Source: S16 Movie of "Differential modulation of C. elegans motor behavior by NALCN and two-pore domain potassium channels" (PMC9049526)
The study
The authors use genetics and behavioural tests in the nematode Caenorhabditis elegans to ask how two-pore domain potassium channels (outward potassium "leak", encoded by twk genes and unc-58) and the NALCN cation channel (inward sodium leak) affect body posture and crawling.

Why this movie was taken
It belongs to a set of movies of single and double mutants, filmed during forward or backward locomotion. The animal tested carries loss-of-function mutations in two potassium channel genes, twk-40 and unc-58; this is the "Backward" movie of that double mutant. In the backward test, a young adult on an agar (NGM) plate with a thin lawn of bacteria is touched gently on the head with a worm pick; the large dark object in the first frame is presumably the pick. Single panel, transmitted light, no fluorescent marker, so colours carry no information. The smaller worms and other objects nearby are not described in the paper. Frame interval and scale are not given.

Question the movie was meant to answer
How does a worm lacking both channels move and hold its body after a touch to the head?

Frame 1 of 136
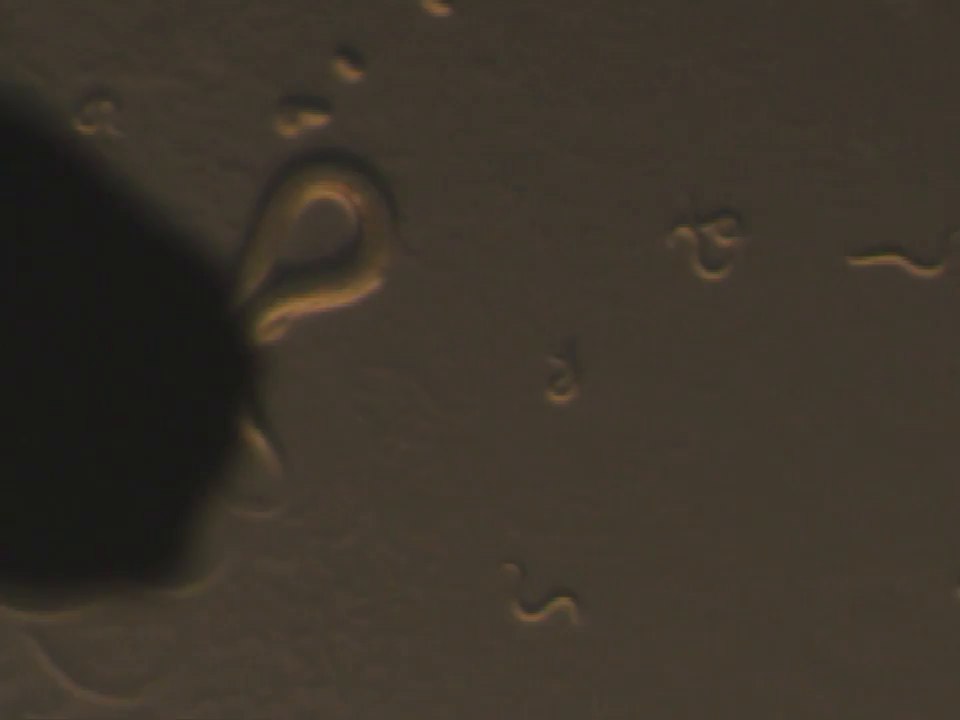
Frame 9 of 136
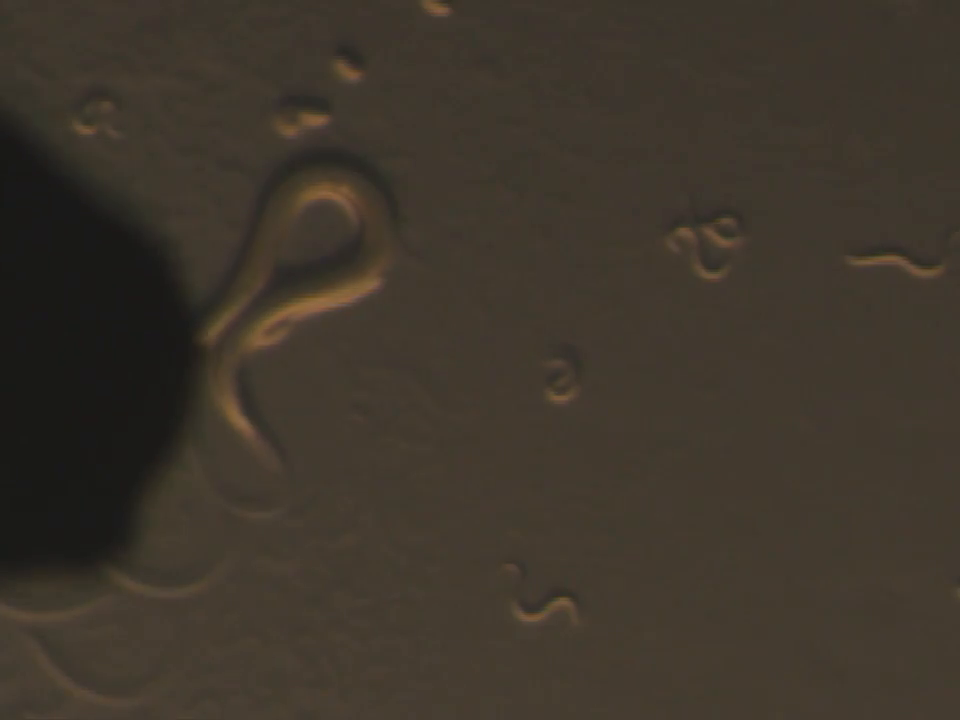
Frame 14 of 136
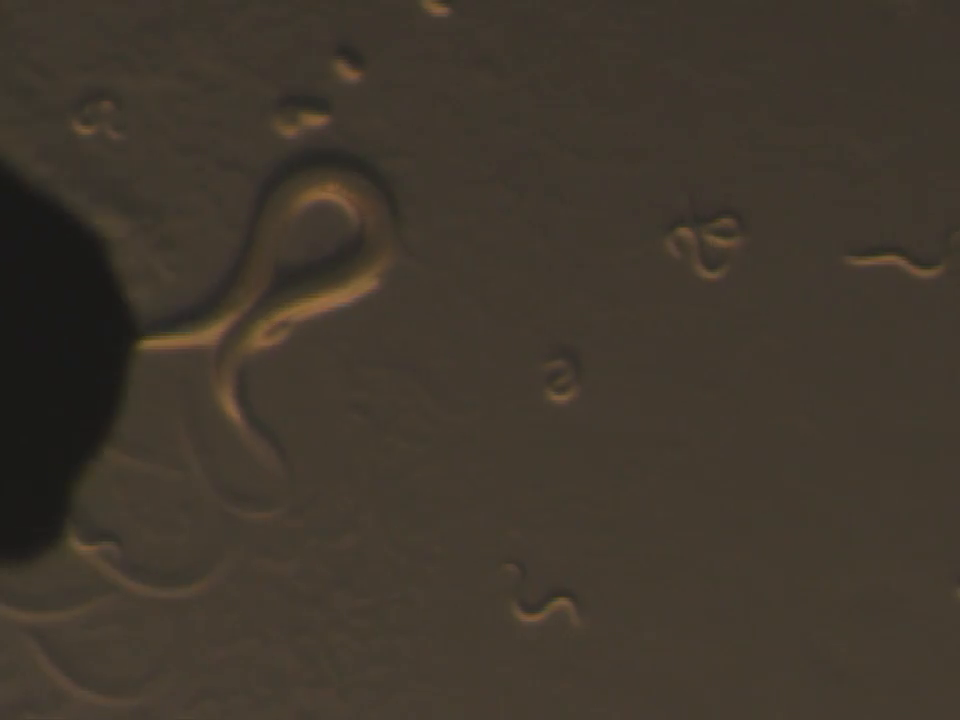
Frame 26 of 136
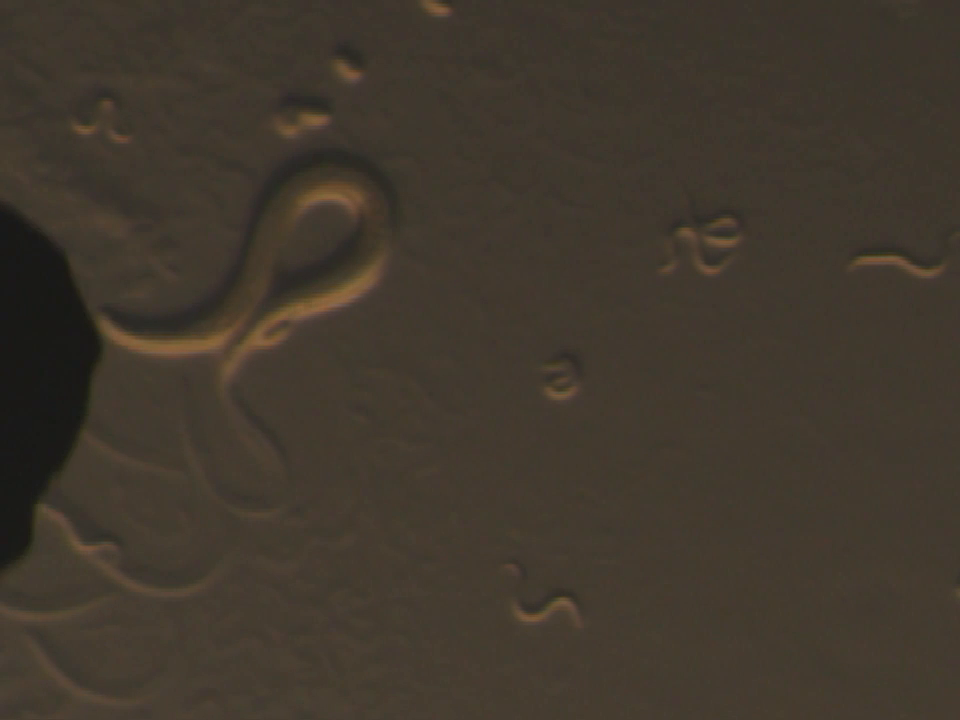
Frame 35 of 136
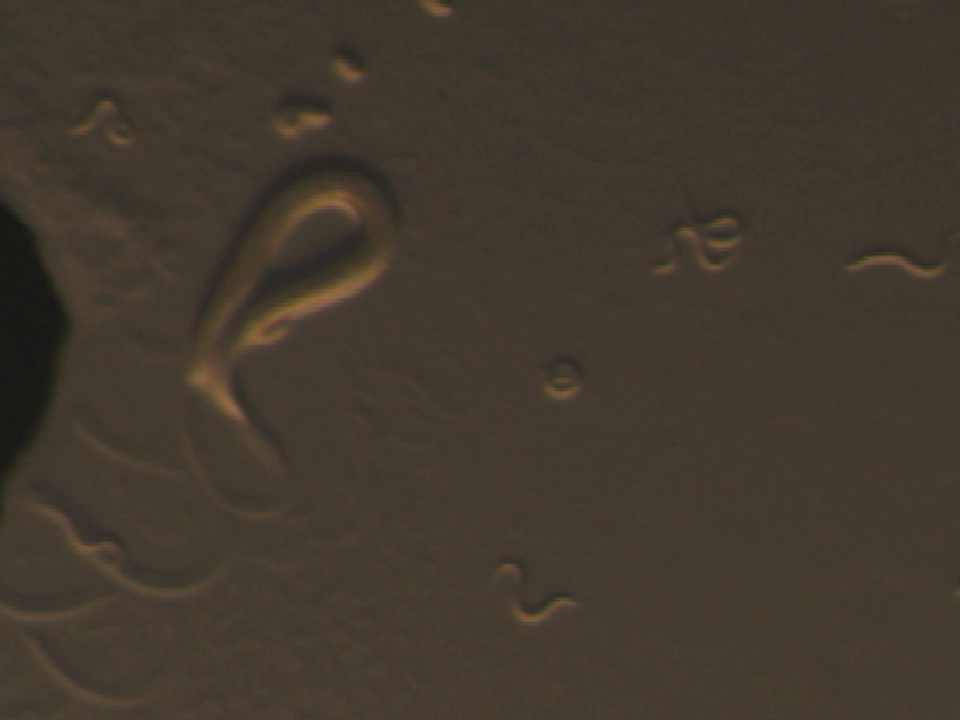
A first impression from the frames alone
The opening fold and the final spiral lie on the same body side, while the opposite side makes only open bends. Seen: traced from the pick-touched end to the other end, the teardrop loop and the coil curve in the same sense. The loop crosses itself and the coil exceeds a full turn. The intervening bend of opposite sign only reaches a U, and the shallower flanking bends never close. Closed postures on one side appear in both the forward slide and the probable reversal. Inference: the defect may include a fixed dorsal-ventral imbalance as well as a general increase in bend depth, for example excess excitation or weak cross-inhibition on one side. If the side belongs to the animal and not to the direction of travel, the coil needs no backward-specific failure, which weakens the explanation in the notes. Only two closed bends were seen in one worm, so chance is a strong alternative.

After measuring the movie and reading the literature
Mutant worm's loops do not show one-sidedness
A worm lacking two potassium channels folds and then coils toward the same side in this one clip, but the bend in between turns just as far the other way, and the one other clip of this mutant shows closed loops on both sides, so a fixed lean to one side is not supported.

The decisive test, the side of the coil in many head touches with the vulva in view, cannot be run: there is one backward movie of this strain, one coil and no visible vulva. What follows weighs the evidence offered for a fixed side; it does not prove symmetry.

The worm is touched at one end, presumably the head, slides a short way with that end leading, then reverses after frame 33 and winds up from the other end. The first reader saw that the opening fold and the final spiral curve the same way while the bend between stays open, and suggested a fixed imbalance between back and belly muscle.

The sign is right. The fold turns about +230° and the coil grows from +218° at frame 61 to +477° at frame 99. But the bend between is not shallow: it turns -210 to -247°, as far as the fold, with similar peak curvature. The fold crosses itself because long arms extend from both ends; the U does not. Crossing is not depth.

The match also has a plain cause. A crawling worm alternates sides, so the first and third bends in a row lie on the same side. They are not two independent events.

The same double mutant crawling forward bends both ways, -241° and +233°, and bends of both signs touch or cross the body (1 of 1 movie). A related double, twk-48 twk-40, forms a closed figure-eight while coiling backward, +291° and -353° at once. The twk-40 single also makes tight bends of both signs, on weaker traces. So one-sided closure repeats in none of three mutant movies with closed bends. Two of these are other genotypes, and the third is forward.

Some measurements favour the first reader. Net turning is positive in all six traces of this movie, strongly so once the coil forms, and the coil is the tightest bend. In the forward movie the four net values are -37, 0, +52 and +11°, which gives no constant lean.

The paper already reports the coil: head touch induces it in this strain, tail touch does not, with very deep curvature. The first reader argued that a fixed side makes a backward-specific failure unnecessary; that argument loses its support. In published work, exciting all cord cholinergic neurons gives coiling and deep bending without a side bias. That loss of potassium leak acts similarly is inference, untested here.

What stays open is narrow: whether the backward coil always winds toward one side. Wild-type deep turns after touch are ventral, but they are led by the head. The object resembling a vulva is left behind on the agar. An automatic loop count failed its positive control and is not used.

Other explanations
1) Fixed dorsal-ventral imbalance in both directions of travel (about 3%). For: loop and coil same sign, positive net turning in 6 of 6 S16 traces. Against: equal opposite U; both signs close in S15, with net turning -37, 0, +52, +11° in its four traces.
2) Side-biased coil in backward drive only (about 15%; it could coexist with the best explanation). For: one unreversed coil; wild-type deep turns after touch are ventral. Against: those are head-led turns on resuming forward movement, whereas this coil starts at the presumed tail. n = 1, vulva unseen.
3) Coil side set by the bend phase at the tail when alternation fails (a sub-version of the best explanation; about 60%). For: the coil starts as the next alternating bend after the U (1 of 1), and S14's coil likewise follows an opposite bend. Against: no repeat coils show both sides.
4) Mechanical trapping in its own coil and groove. For: the end slides along its own body in frames 77-134. Against: the S15 worm crosses itself and escapes, so not sufficient.
5) Pick set the opening fold. Contact is already present at frame 1, so cannot be excluded for the fold; the pick is gone before the coil.

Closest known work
Nearest: PMC9049526 (source; opened): same strain, coil and deep curvature reported; side not stated. Nothing is left as new except an unanswered question about coil side.
PMC6173582 (opened): exciting all cord cholinergic neurons gives coiling and deep bending with no dorsal or ventral bias; exciting AS neurons alone gives dorsal bias. Differs: optogenetics.
PMC5030097 (opened): wild-type omega and delta turns are deep, ventrally biased coils. Differs: head-led, wild type.
PMC3614513 (opened): touch-evoked reversal ends in a steep ventral head bend sliding along the ventral side. Differs: the coil here starts at the presumed tail.
PMC7986531 (opened): cross-inhibition and shrinking in GABA mutants; no one-sided coil in passages read.
PMC4980115 (opened): unc-55 loss relocates VD synapses dorsally; passages read do not give coil side. That unc-55 mutants coil ventrally in reverse is recollection, not tested.
PMC5638609 (opened, no matching passage).

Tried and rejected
Automatic count of enclosed holes: rejected, since oblique lighting splits the body into bands and it missed loops plainly visible in S15; its negatives count for nothing. Lens-shaped object as vulva: rejected, it stays on the agar. Spiral angle at frame 134: not traced, inner whorls ambiguous. Weak traces: S16 frame 31 (only 191 of 300 refits kept the same number of bends), S4 frames 306 and 333 (not jittered, spurious end wiggles, S4 333 incomplete). Jitter tests point placement only, not the choice of path at crossings.

